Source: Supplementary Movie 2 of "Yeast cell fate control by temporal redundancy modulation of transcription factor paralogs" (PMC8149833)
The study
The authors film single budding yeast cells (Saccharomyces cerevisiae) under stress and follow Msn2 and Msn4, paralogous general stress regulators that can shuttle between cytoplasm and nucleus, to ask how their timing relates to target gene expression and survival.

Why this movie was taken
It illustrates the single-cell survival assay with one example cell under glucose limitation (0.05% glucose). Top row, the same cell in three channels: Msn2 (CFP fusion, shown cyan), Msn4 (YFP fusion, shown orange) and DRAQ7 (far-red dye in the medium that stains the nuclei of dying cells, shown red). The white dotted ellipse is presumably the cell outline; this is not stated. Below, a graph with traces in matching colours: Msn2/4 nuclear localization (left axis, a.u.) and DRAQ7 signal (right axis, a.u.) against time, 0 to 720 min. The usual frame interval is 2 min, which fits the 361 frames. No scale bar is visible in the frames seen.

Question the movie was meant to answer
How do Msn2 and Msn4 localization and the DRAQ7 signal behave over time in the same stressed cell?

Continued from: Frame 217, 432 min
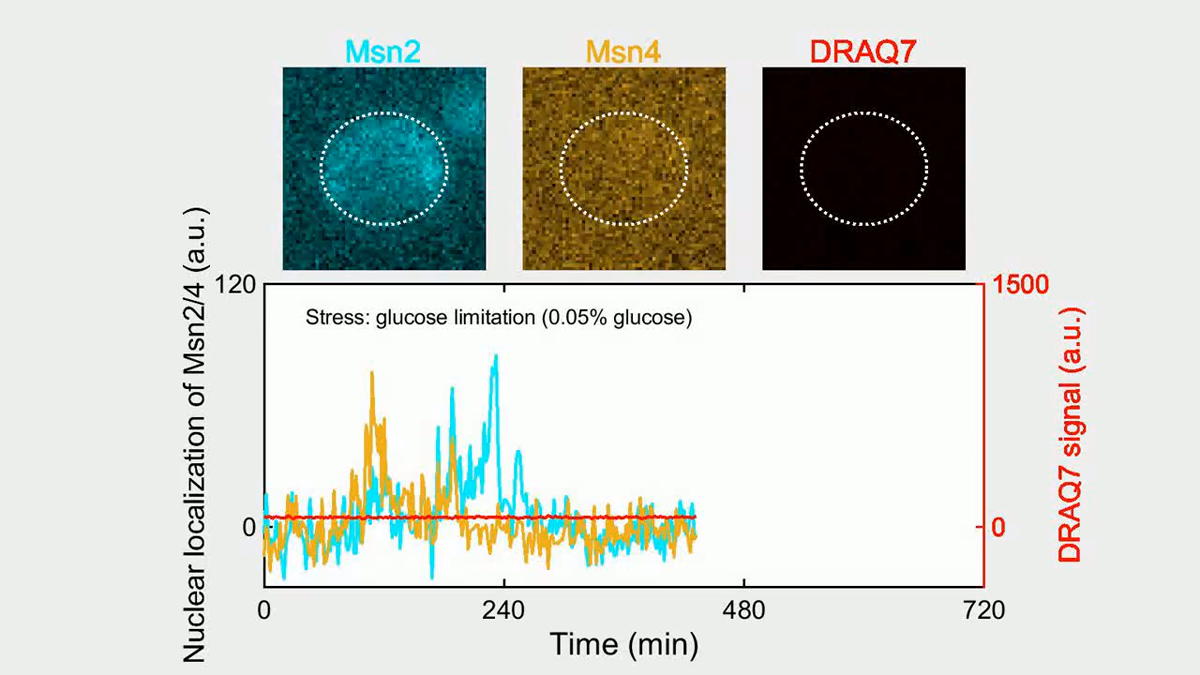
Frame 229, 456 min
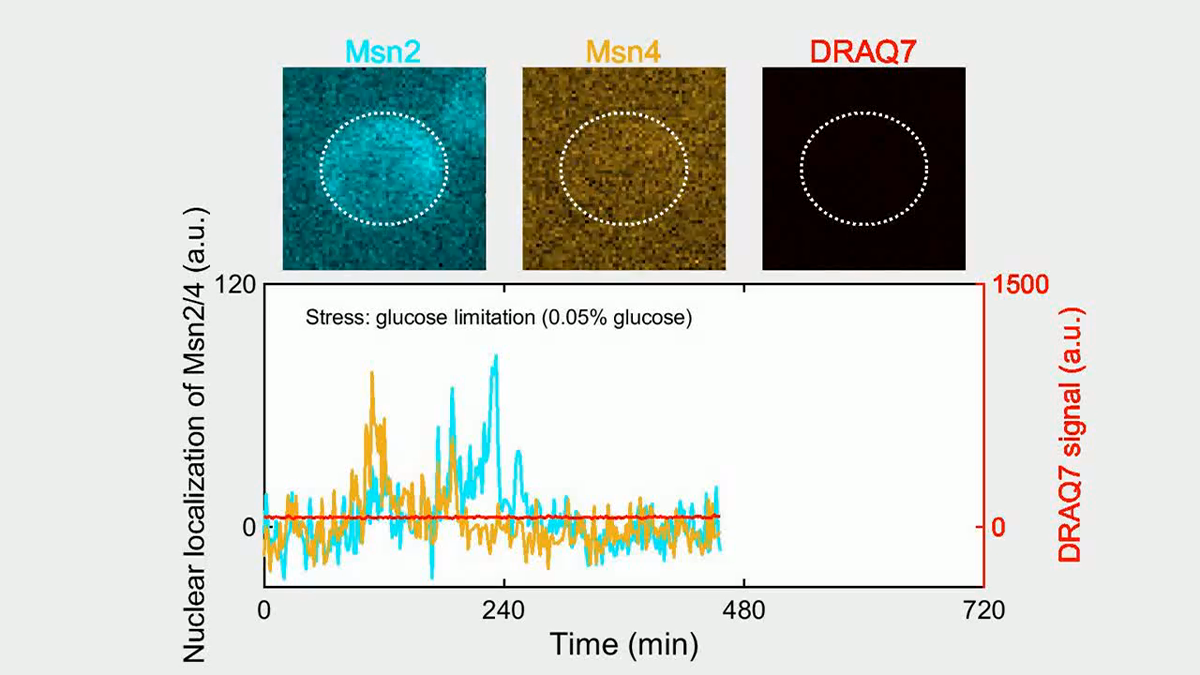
The cell remains in its quiet phase, now about 200 minutes after the last Msn2 pulse, with no sustained import of either paralogue. Msn2's trace touches about 20 around 452 min, among the highest values since pulsing stopped, and by 456 min it is back below zero, near −11. An import and export cycle within a few minutes is possible, since the pulse near 174 min was almost as short, but this rise is less than half as high and stays within the scatter seen before the first pulse, so I would not call it renewed signalling. The density on one side is no support for it either: Msn2 lies in the same broad crescent before, during and after the touch, so this is its standing distribution rather than a pulse.

Msn4 stays near zero, and its channel brightens and dims across cell and surroundings alike, so it cannot show whether Msn4 joined in. Kinase A activity probably still holds Msn2 in the cytoplasm. DRAQ7 is still excluded, so the membrane remains intact.

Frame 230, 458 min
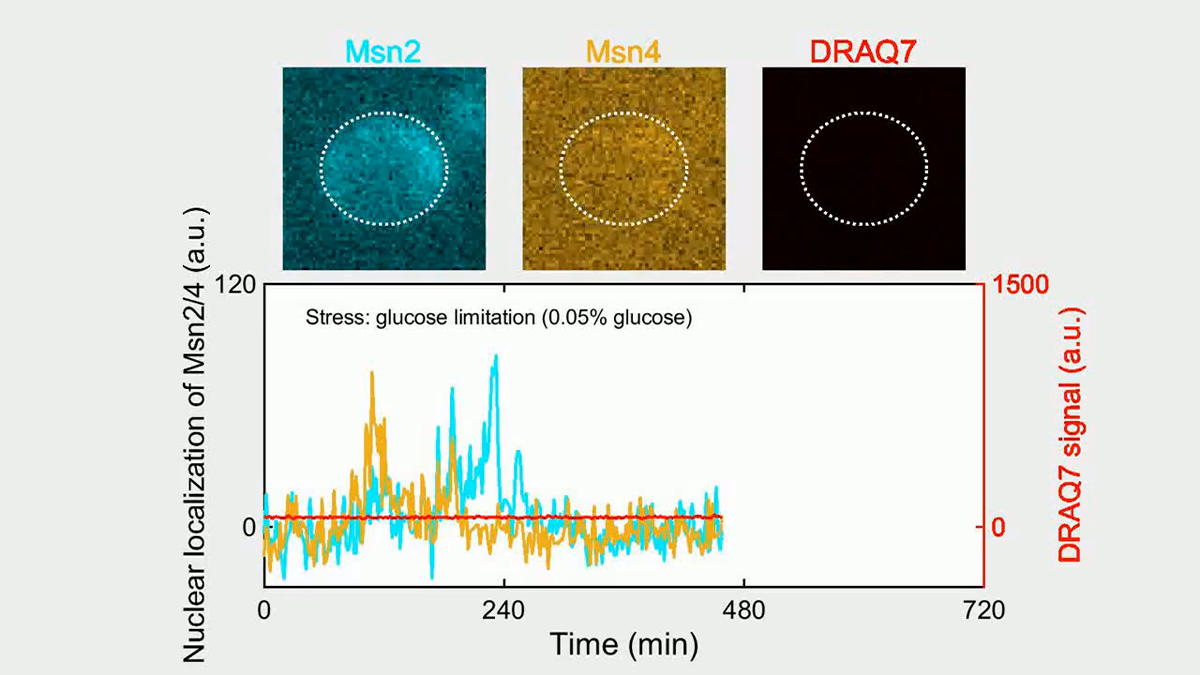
The cell shows no resolvable change in its stress signalling over these 2 minutes, and both paralogues stay largely out of the nucleus. Msn2's trace remains around zero, although the protein still looks denser on the nuclear side. The cell and its surroundings dim together in the Msn2 channel, so this is not sudden loss of Msn2 and does not amount to import. The Msn4 channel brightens inside and outside the cell alike, without a nuclear patch or a rise in its trace, so it gives no evidence of new Msn4 protein or a pulse.

Continued cytoplasmic retention, probably under kinase A activity, still fits, but one interval this short cannot strengthen the case for adaptation. DRAQ7 stays at background, so the plasma membrane still excludes the dye.

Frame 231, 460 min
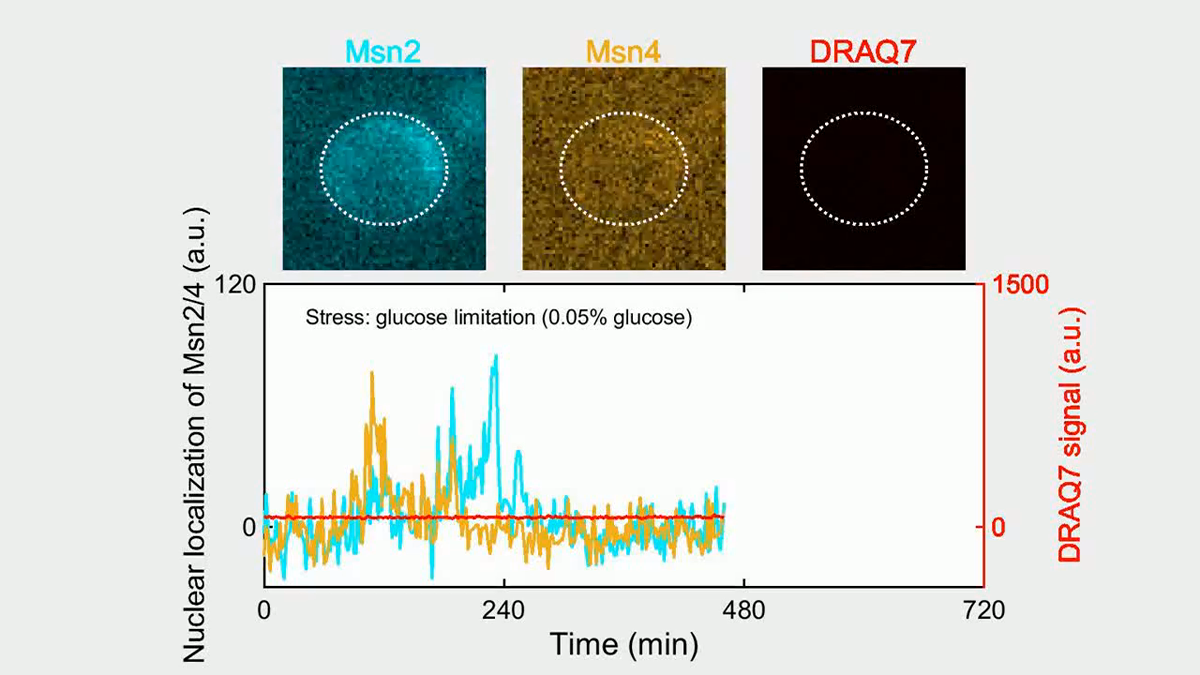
The cell stays in its quiet phase, with neither paralogue clearly entering the nucleus over these 2 minutes. Msn2's trace ticks up to about 10, well inside the scatter it has shown since pulsing stopped, and the protein keeps the same crescent along one edge, with a dimmer centre. Because that unevenness persists whether the trace sits just below or just above zero, it more likely reflects where the cytoplasm lies, probably pushed aside by a large vacuole, than import starting.

The Msn4 channel dims inside and outside the cell together, reversing the brightening at 458 min, which confirms that as background flicker rather than a change in Msn4 protein. Any weak Msn4 movement would still be hidden. DRAQ7 remains at background, so the plasma membrane is intact, and continued cytoplasmic retention, probably under kinase A activity, remains the simplest reading.

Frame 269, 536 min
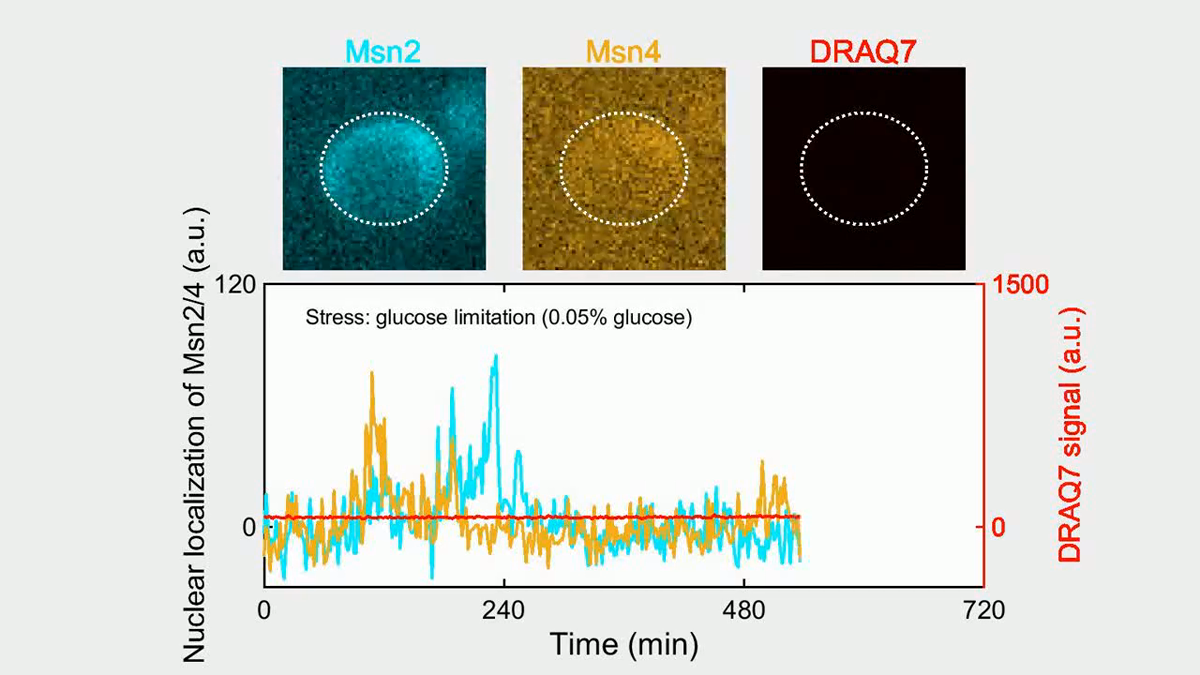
The cell possibly breaks its long quiet phase with a weak import episode of Msn4 alone, but the evidence is thin. Msn4's trace leaves its scatter at 498 min, reaching about 32, returns to the low 20s at several points between 510 and 522 min, and is at or below zero by 536 min. It averages about 13 over this half hour, against about 4 just before and after. No compact nuclear patch forms. The faint Msn4 density lies in the same edge crescent as Msn2, away from the centre of the earlier nuclear patches, and is there before and after the raised values as well, so it need not mark the nucleus.

Msn2 does not join in: its trace often sits at −10 to −15, though the protein still fills the crescent. A general fall in kinase A activity should favour import of both, so if the episode is real, a paralogue-specific step in phosphorylation or transport is a better guess. Both channels have been regaining contrast since about 460 min. New protein is possible, and in other work Msn4 expression rises as growth slows while Msn2's stays stable (PMC6874299), but the neighbour brightens in parallel, so a shared imaging cause also fits.

DRAQ7 stays at background, so the membrane remains intact.

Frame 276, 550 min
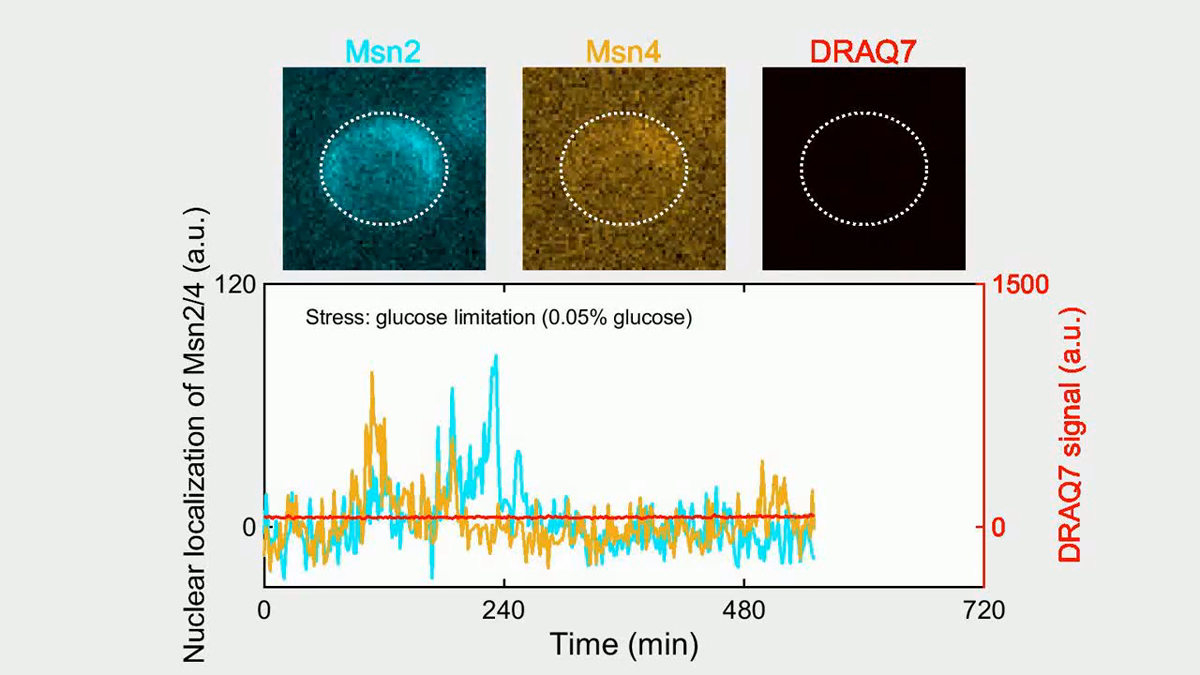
The cell does not clearly renew import after its doubtful Msn4 episode. Msn4's trace stays near zero, touches about 17 at 548 min and falls back by 550 min. A single point this low, within the early scatter, is not a pulse, and no compact nuclear patch forms. Over these minutes Msn4 is faintly denser along the same edge as Msn2.

Msn2 stays out of the nucleus by its trace, which ends near −15, while the crescent that has built up since about 380 min is now sharper: the signal along that edge is more than twice that on the opposite side, and the centre is dim. Two different proteins sharing this shape, with no positive score, argues for displaced cytoplasm rather than import. A large vacuole excluding both proteins remains a plausible guess, but no vacuole marker tests it.

DRAQ7 remains at background, so the membrane is intact, and cytoplasmic retention of Msn2 persists nearly five hours after its last pulse.

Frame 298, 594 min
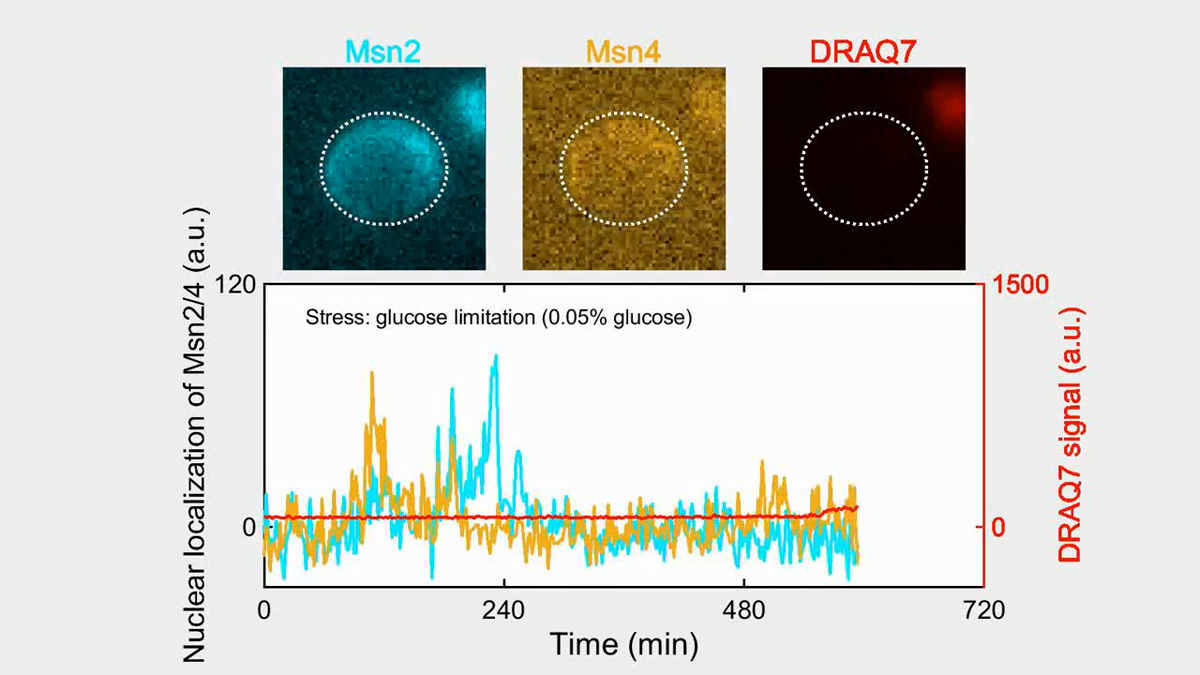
A neighbouring cell is probably dying, while the tracked cell still appears to keep its membrane barrier. DRAQ7 appears faintly in the neighbour at 554 to 556 min and is near its plateau by about 572 min, as expected once its plasma membrane fails and the dye reaches DNA. The neighbour's CFP signal roughly doubles over 552 to 560 min, just as the dye enters. That could be Msn2, but broad autofluorescence, common in dying yeast, or the cell shifting into view or focus would also fit.

The tracked cell's DRAQ7 trace rises from about 70 at 556 min to nearly 120 by the mid 580s, then levels off. The empty medium beside it brightens too, most strongly toward the neighbour, and no stained nucleus appears, so spilled light is likelier than dye entry, though a slight leak remains possible.

The tracked cell shows no clear import: Msn2 stays mostly below zero, and Msn4 reaches only about 20 before both end near −18. Both cells presumably share the same medium, so their different fates would reflect cell-to-cell differences in stress tolerance.

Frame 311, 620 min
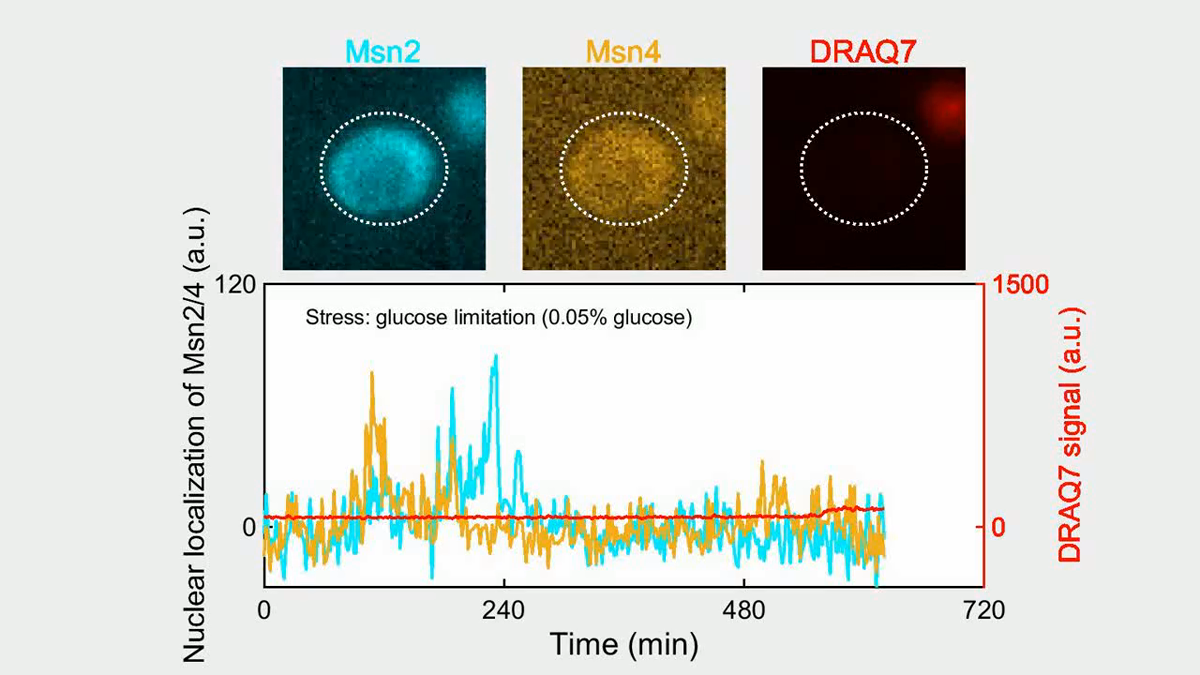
The cell collapses in size while its membrane still appears to keep DRAQ7 out. From about 596 min its outline draws in: its projected area is roughly 20% smaller by 606 min and 30% smaller by 620 min, after being steady for hours. Over the same minutes the one-sided crescent gives way to a more even fill, and both channels brighten across the whole body. Water loss with failing turgor, perhaps with rupture or shrinkage of the large vacuole guessed earlier, would produce such a change, but no marker tests it.

Shrinkage concentrates the contents but should not raise their total, yet the summed CFP signal grows by about 45% and YFP rises too. The neighbour's CFP barely changes, so display scaling does not explain this. New Msn2 and Msn4 is possible, but a joint rise also fits autofluorescence, which in other work increases in stressed and dying yeast.

Neither paralogue shows sustained import. Msn2's trace dips to about −30 at 612 min, touches 15 at 616 min and falls back, with no compact nuclear patch.

DRAQ7 holds near 115 with no stained nucleus, which favours light spilling from the neighbour. A barely visible cell-wide excess over the medium leaves a trace leak or autofluorescence possible.

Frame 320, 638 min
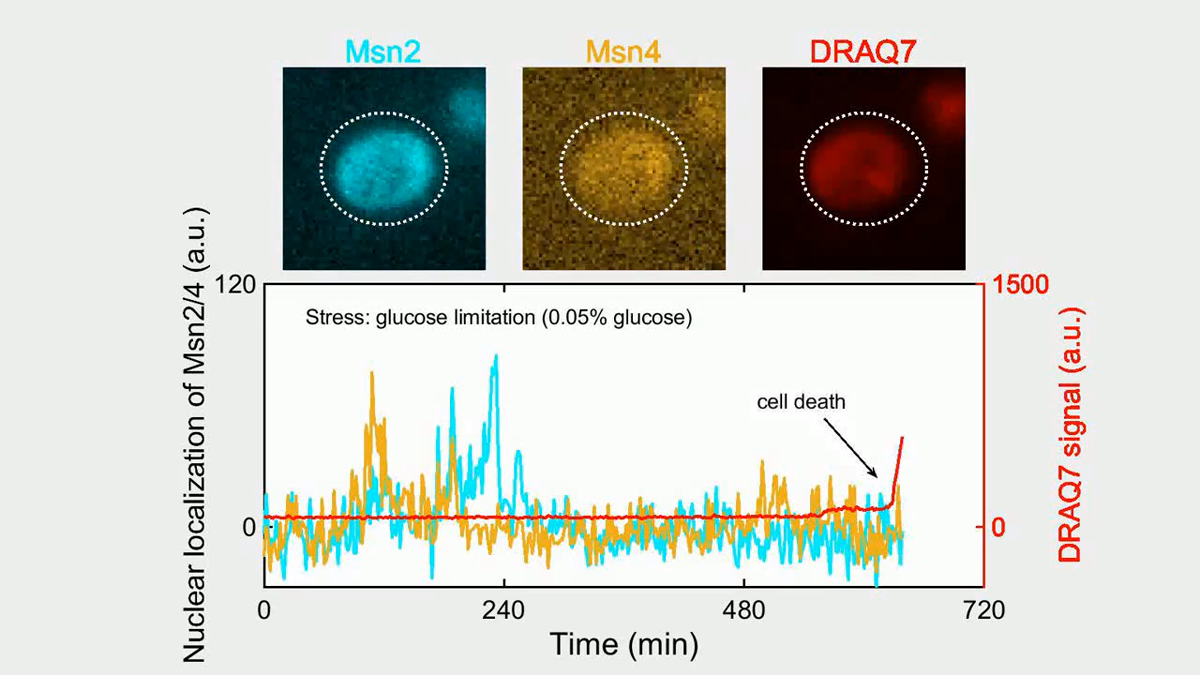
The tracked cell dies: its plasma membrane stops excluding DRAQ7, and dye floods in within about 10 minutes. Its trace leaves the plateau near 120 around 628 min, where the authors mark cell death, and climbs steeply to about 550. The dye now fills the body, with a denser spot on one side that is probably the nucleus. Staining this diffuse may reflect dye binding RNA, or nuclear breakdown. The sharp break supports spilled light for most of the earlier plateau, and the collapse that began near 596 min now looks like a pre-death change: the body keeps contracting as the dye enters, and its projected area is now about 45% below its earlier size.

CFP and YFP signals remain inside the shrunken cell, so the barrier admits a small dye without obvious loss of these large fusions, though autofluorescence may contribute. Neither paralogue shows a sustained pulse before death, and Msn4's brief touch near 20 is scatter. Death comes over six hours after Msn2's last clear pulse, so the quiet phase I called adaptation did not secure survival and may partly have reflected failing energy supply.

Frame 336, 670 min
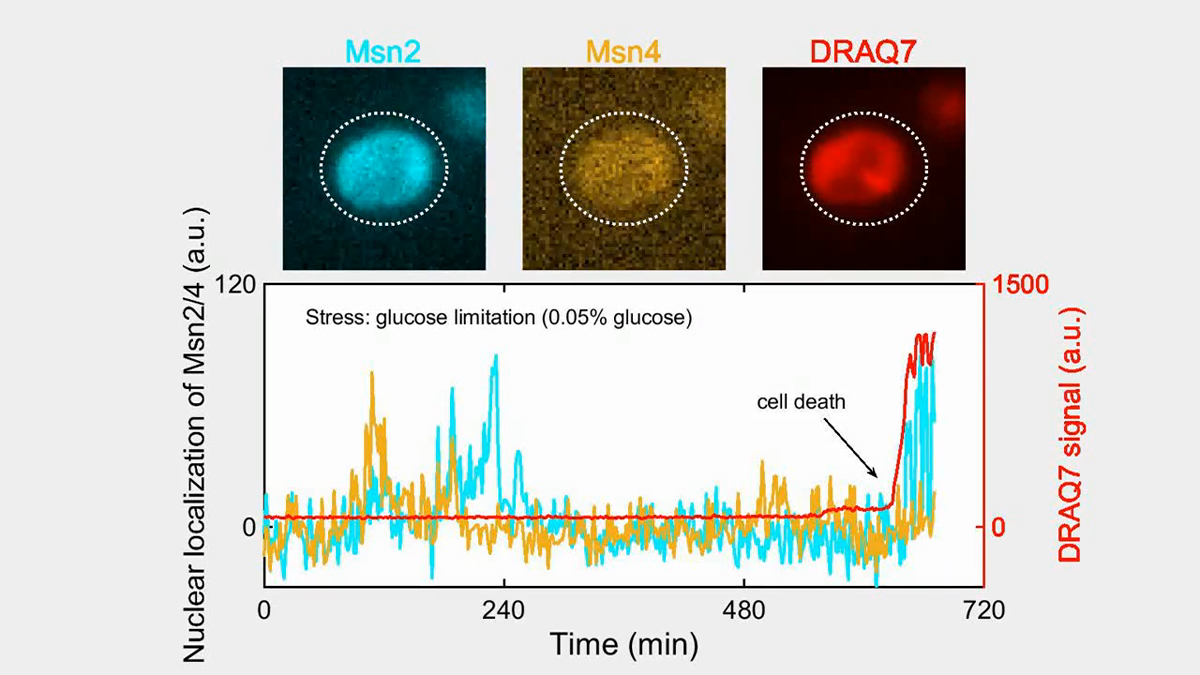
The dead cell nears saturation with dye: DRAQ7 climbs from about 550 to 1,050 by roughly 646 min, then fluctuates between about 1,000 and 1,200. Entry thus takes under 20 minutes, and the plateau suggests that accessible binding sites are filling and dye inside is nearing balance with the medium. The one-sided dense spot persists and sharpens, supporting the nucleus, while the rest stays stained, probably through RNA. A darker indentation beside it could be a vacuole with little nucleic acid.

Msn2's score jumps to about 50 by 644 min, then swings between near baseline and about 80, but I would not call this signalling. CFP stays spread through the body without a compact focus matching the DRAQ7 spot, and Msn4 remains near baseline. Regulated import needs energy and a Ran gradient, which a leaky cell probably cannot sustain. Uneven autofluorescence or collapsing contents more likely distorts the score, though passive Msn2 redistribution and binding to DNA remain possible.

